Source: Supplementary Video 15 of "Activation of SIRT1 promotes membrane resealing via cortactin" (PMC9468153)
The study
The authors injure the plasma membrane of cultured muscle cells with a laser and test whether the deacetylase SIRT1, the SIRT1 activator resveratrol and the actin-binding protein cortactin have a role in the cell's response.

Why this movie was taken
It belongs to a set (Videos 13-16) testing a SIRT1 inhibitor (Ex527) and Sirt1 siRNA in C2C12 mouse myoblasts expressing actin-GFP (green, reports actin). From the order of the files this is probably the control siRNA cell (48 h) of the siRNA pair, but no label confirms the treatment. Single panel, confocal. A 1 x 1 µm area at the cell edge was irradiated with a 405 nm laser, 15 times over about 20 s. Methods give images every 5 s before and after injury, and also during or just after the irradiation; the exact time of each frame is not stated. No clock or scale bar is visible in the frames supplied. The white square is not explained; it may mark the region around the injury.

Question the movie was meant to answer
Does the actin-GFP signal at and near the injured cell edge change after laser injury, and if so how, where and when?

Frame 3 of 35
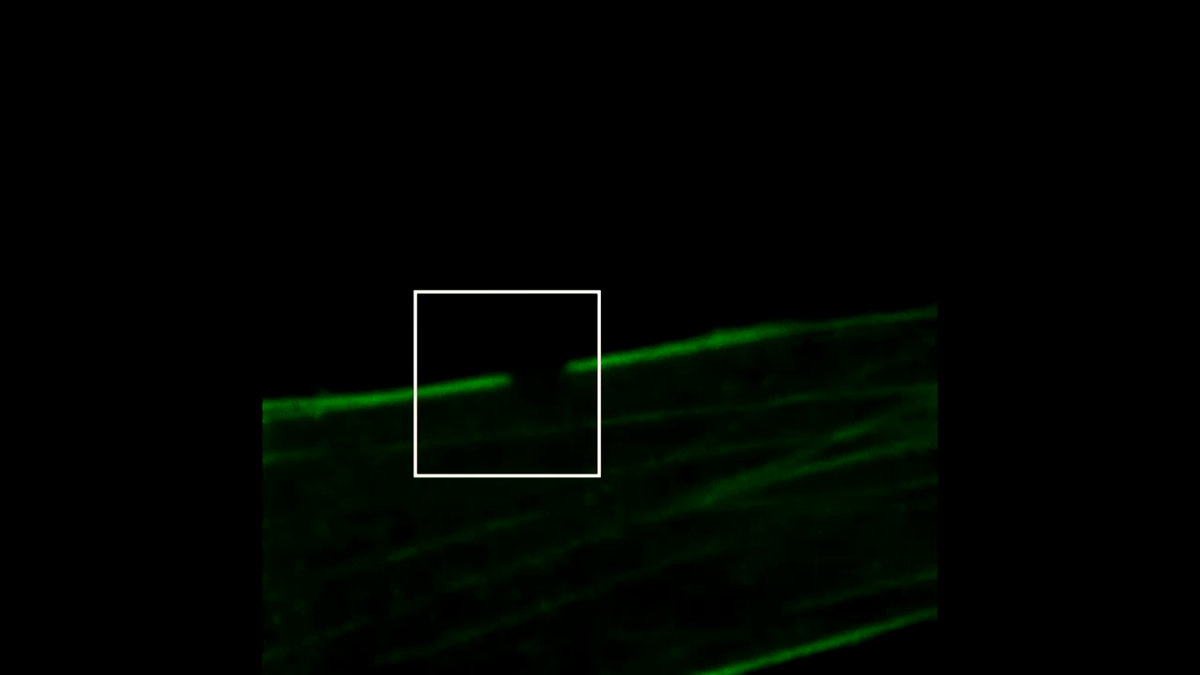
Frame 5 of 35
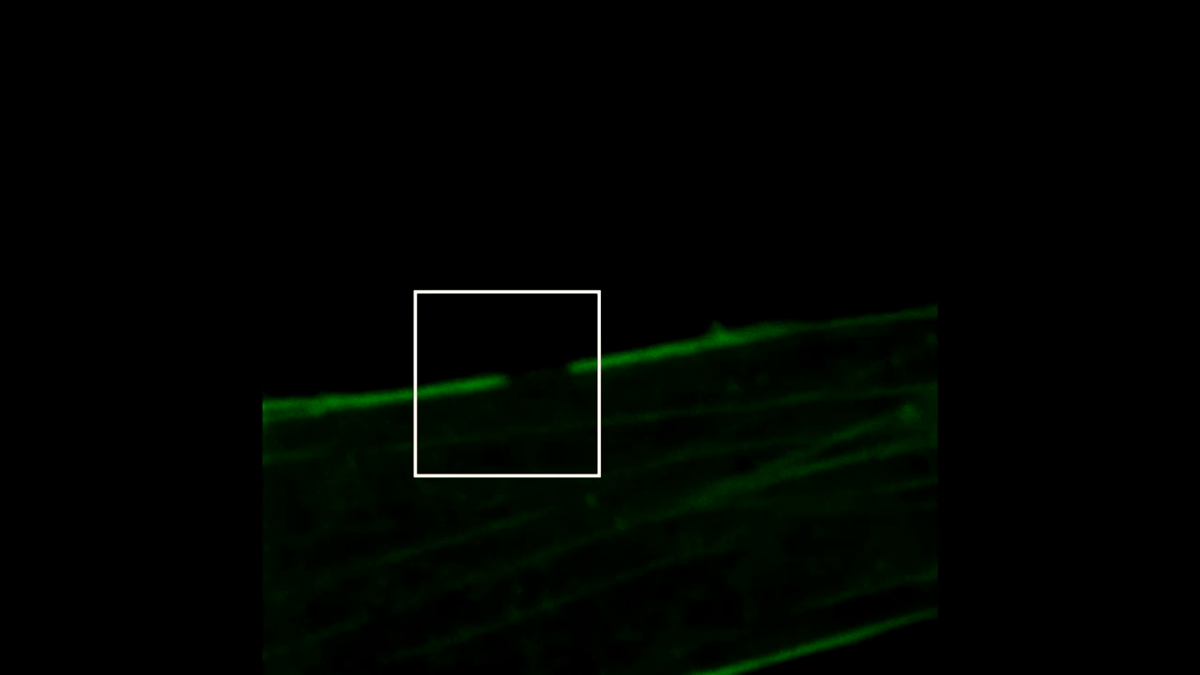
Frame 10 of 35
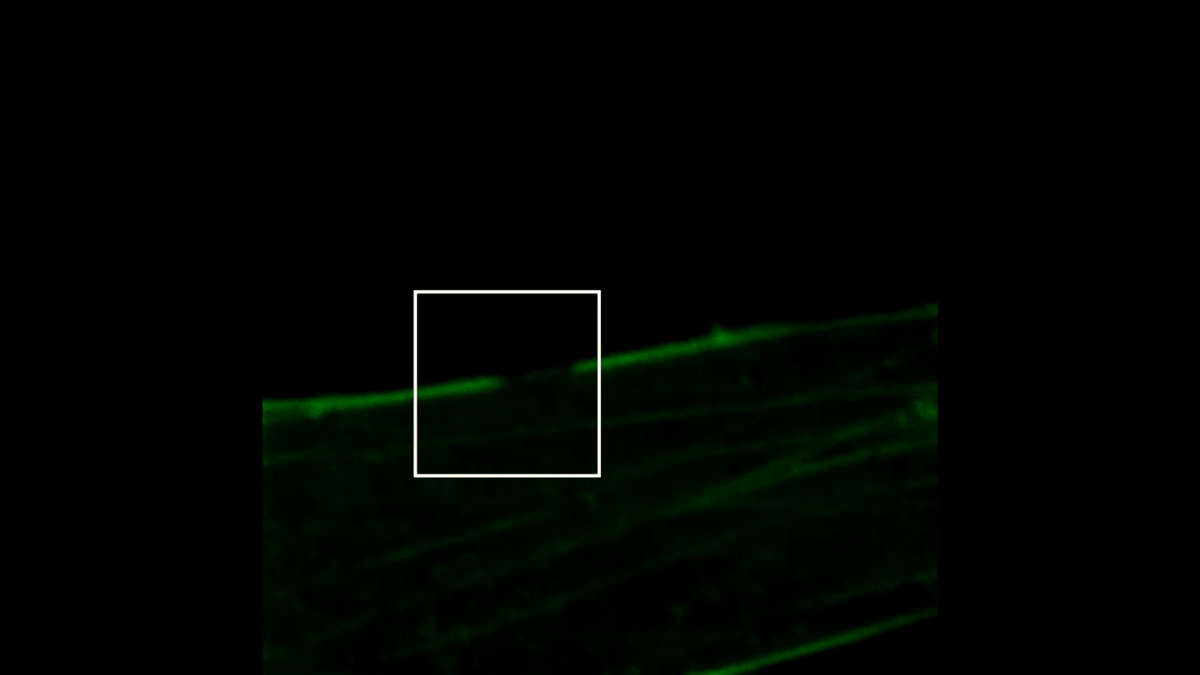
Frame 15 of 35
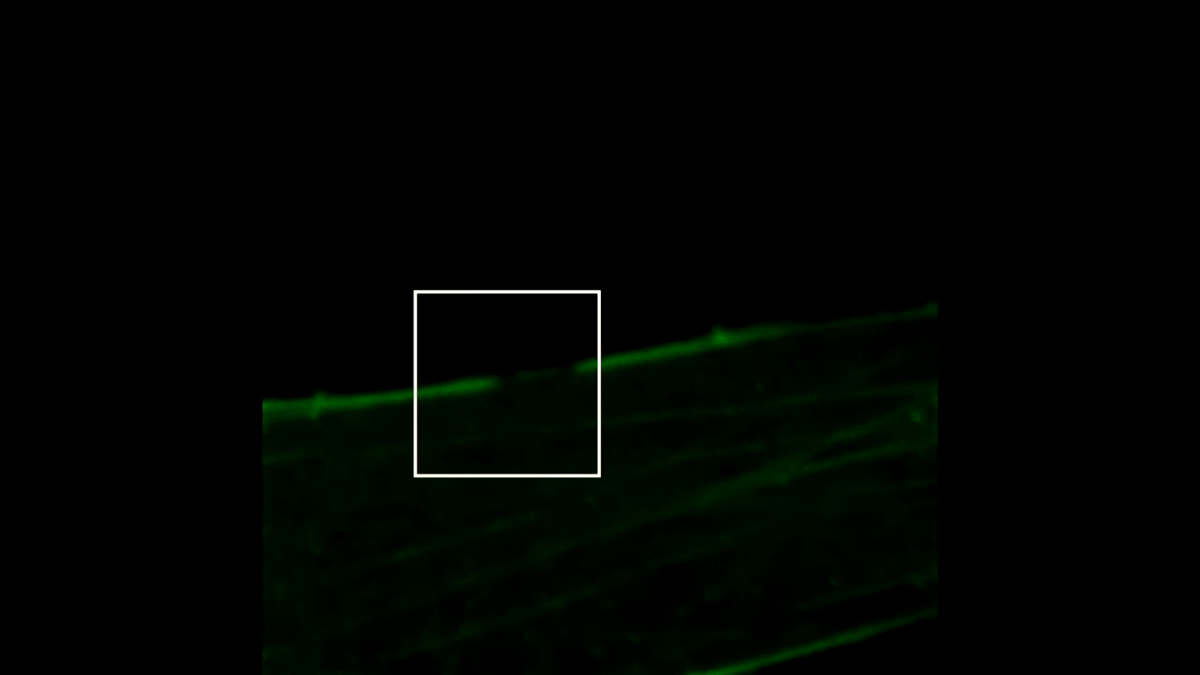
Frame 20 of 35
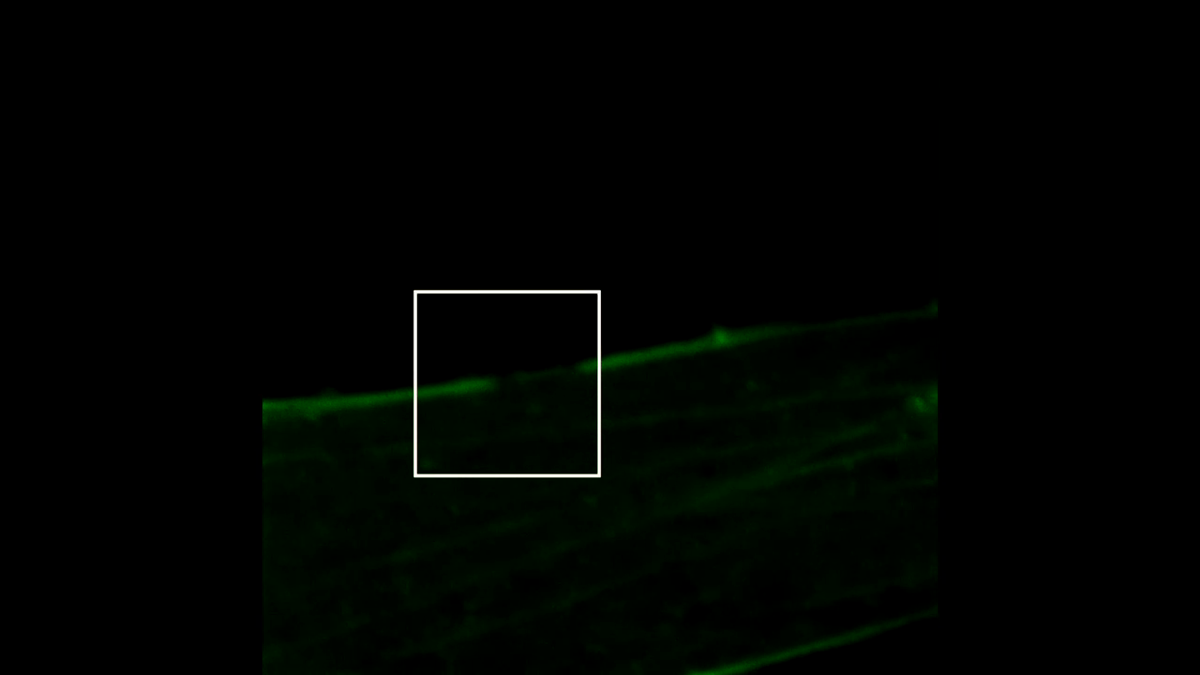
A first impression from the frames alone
Recovering actin occupies roughly the original irradiated length, while the strips vacated by the retreating stumps stay dark. Seen: the thin actin-GFP trace (clearest frames 13-30) spans roughly the stretch that was dark in frame 3. The dark strips beside it match the stretches that still carried cable in frame 3 and were vacated later. Inference: this is the reverse of what simple bleaching predicts, because the late-vacated strips were not blanked in frame 3. One idea is that a bleached fragment of cable or cortex stays anchored at the wound and regains fluorescence by subunit exchange, while the cable separates from it at both ends. The alternative is new cortex built only where the membrane was hit. Either would split the loss into a bleached core and two true breaks. The notes describe the dark strips but not this match.

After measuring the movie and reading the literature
Faint actin regrows inside the laser-cut gap
In one muscle cell, a faint patchy actin line slowly appeared in the gap a laser had made in the edge cable and grew until it roughly filled the first-seen gap, leaving narrow dark strips where the cable ends had drawn back; the one other cell clean enough to compare did not show this match.

The tests that would settle the cause, a filament stain, low-power bleaching alone and a membrane marker, could not be run, and the match appears in one of only two movies clean enough to score. What follows describes one cell.

A myoblast edge carries a thick actin cable. The laser opens a gap, and the first reader noticed that the faint actin returning later seems to fill only that gap, with dark strips where the ends retreated afterwards.

Seen: the gap spans 508-568 in frame 3, and the ends recede to about 491 and 582. A faint line forms in it, rising from about 2 to as much as 20 grey levels while the stumps bleach to half. Late on, the match is fair. A model in which the trace fills exactly the frame 3 gap places the dark minima within about 3 px of those seen in frames 20-28, whereas a trace reaching both stumps would give no such dip. The left strip stays near cytoplasm level.

Seen, against the match: the trace begins as a central segment of 32 px, half the gap, and spreads over about 12 frames; early frames do not fit the model. The right strip is only partly dark. The strips are narrower than the blurred stump edge. The dark minima drift outward with the stumps, which stump tails partly explain. The frame 3 gap is about 1.9 um, not the 1 um irradiated, if Fig 3d shows this cell.

Inferred: patchy new cortex on the wounded edge explains this best. The pattern rearranges over time, while a bleached fragment should recover evenly. But the trace shares the cable's line and near width, its left limit halts near the gap border, and in frames 13-20 its pattern did follow the faint pre-injury variation, so an exchanging island is not excluded. The single cytochalasin cell forms no edge ridge, but its edge is displaced inward and its cable lost, so it is weak evidence.

It did not repeat in DMSO Video 9, where the ends hardly move and the trace fills half the gap; the four others opened could not be scored.

The source paper reports actin return as one number; its Fig 3d shows the trace and darker flanks without comment, and Fig 4d repeats the assay. Nearest known is F-actin polymerising over laser wounds in HeLa cells. Muscle clearance zones and retraction of severed fibres are also known. What is left as new is a loose geometric match in one cell, near resolution.

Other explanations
1. Bleached filament island left in place, regaining fluorescence by exchange, with breaks either side (first reader). About 20%. For: same line and similar width as cable; left limit halts near frame 3 border; late fit of static-gap model. Against: bleached stress fibre regions recover spatially uniformly with a time constant of about 5 min (PMC9639824), while this trace starts short and rearranges. Not excluded: no filament stain.
2. Optical dip or soluble refilling only. About 10%. For: strips near resolution; early rise includes refilling of bleached cytoplasm. Against: a trace continuous to both stumps would not dip so low (12.7-16.5 predicted, 6.6-10.3 seen, frames 20-28), and the trace exceeds cytoplasm 2-2.5 fold.
3. Pure photobleaching of an intact cable. About 3%: gap widens from 60 to about 90 px.
How the ends recede is open: weak marks on the right stump, more than 30 px from the end, shift about 3 px at frame 3-4 then hold, while the end moves about 14 px. Marks nearer the ends gave inconsistent shifts.

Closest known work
Nearest: PMC6636100 (opened). HeLa laser wounds; F-actin polymerises over the wound area, mostly uniformly, shown by kymograph, with checks that the wounds were not bleaching. Same: actin refills the wound area itself. Different: 11 um basal wound, no edge cable, no retreating ends. Left as new: only the loose confinement to the frame 3 gap with a dark left strip, in one cell.
- PMC9468153 (source, opened): recovery reported, geometry not.
- PMC9564287 (opened): Dictyostelium, de novo assembly at the wound without cortical flow.
- PMC8509258 (opened): review; F-actin clearance zone under the annexin repair cap in muscle; similar idea, different geometry.
- PMC4559901 (opened): laser-severed peripheral stress fibres retract; accounts for widening.
- PMC9639824 (opened): actin FRAP in stress fibres.

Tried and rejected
- A first crop missed the edge.
- Half-maximum trace limits jump between patches; fixed thresholds used instead.
- Automatic edge tracing in the other movies was poor; replaced by straightening along the pre-injury cable.
- My first report took the outward movement of the dark minima as counting against the match; modelling shows stump tails give part of it, so this is withdrawn as a refutation.
- My first report counted the CyD cell as clear evidence; its displaced edge makes it weak.
- Limits of the model in a check: it uses the frame 3 stump shape, a flat trace level, and fits early frames badly.
- Stump cross-correlation near the ends was inconsistent and not used.
- No sign of spliced frames; far marks move about 3 px then hold.

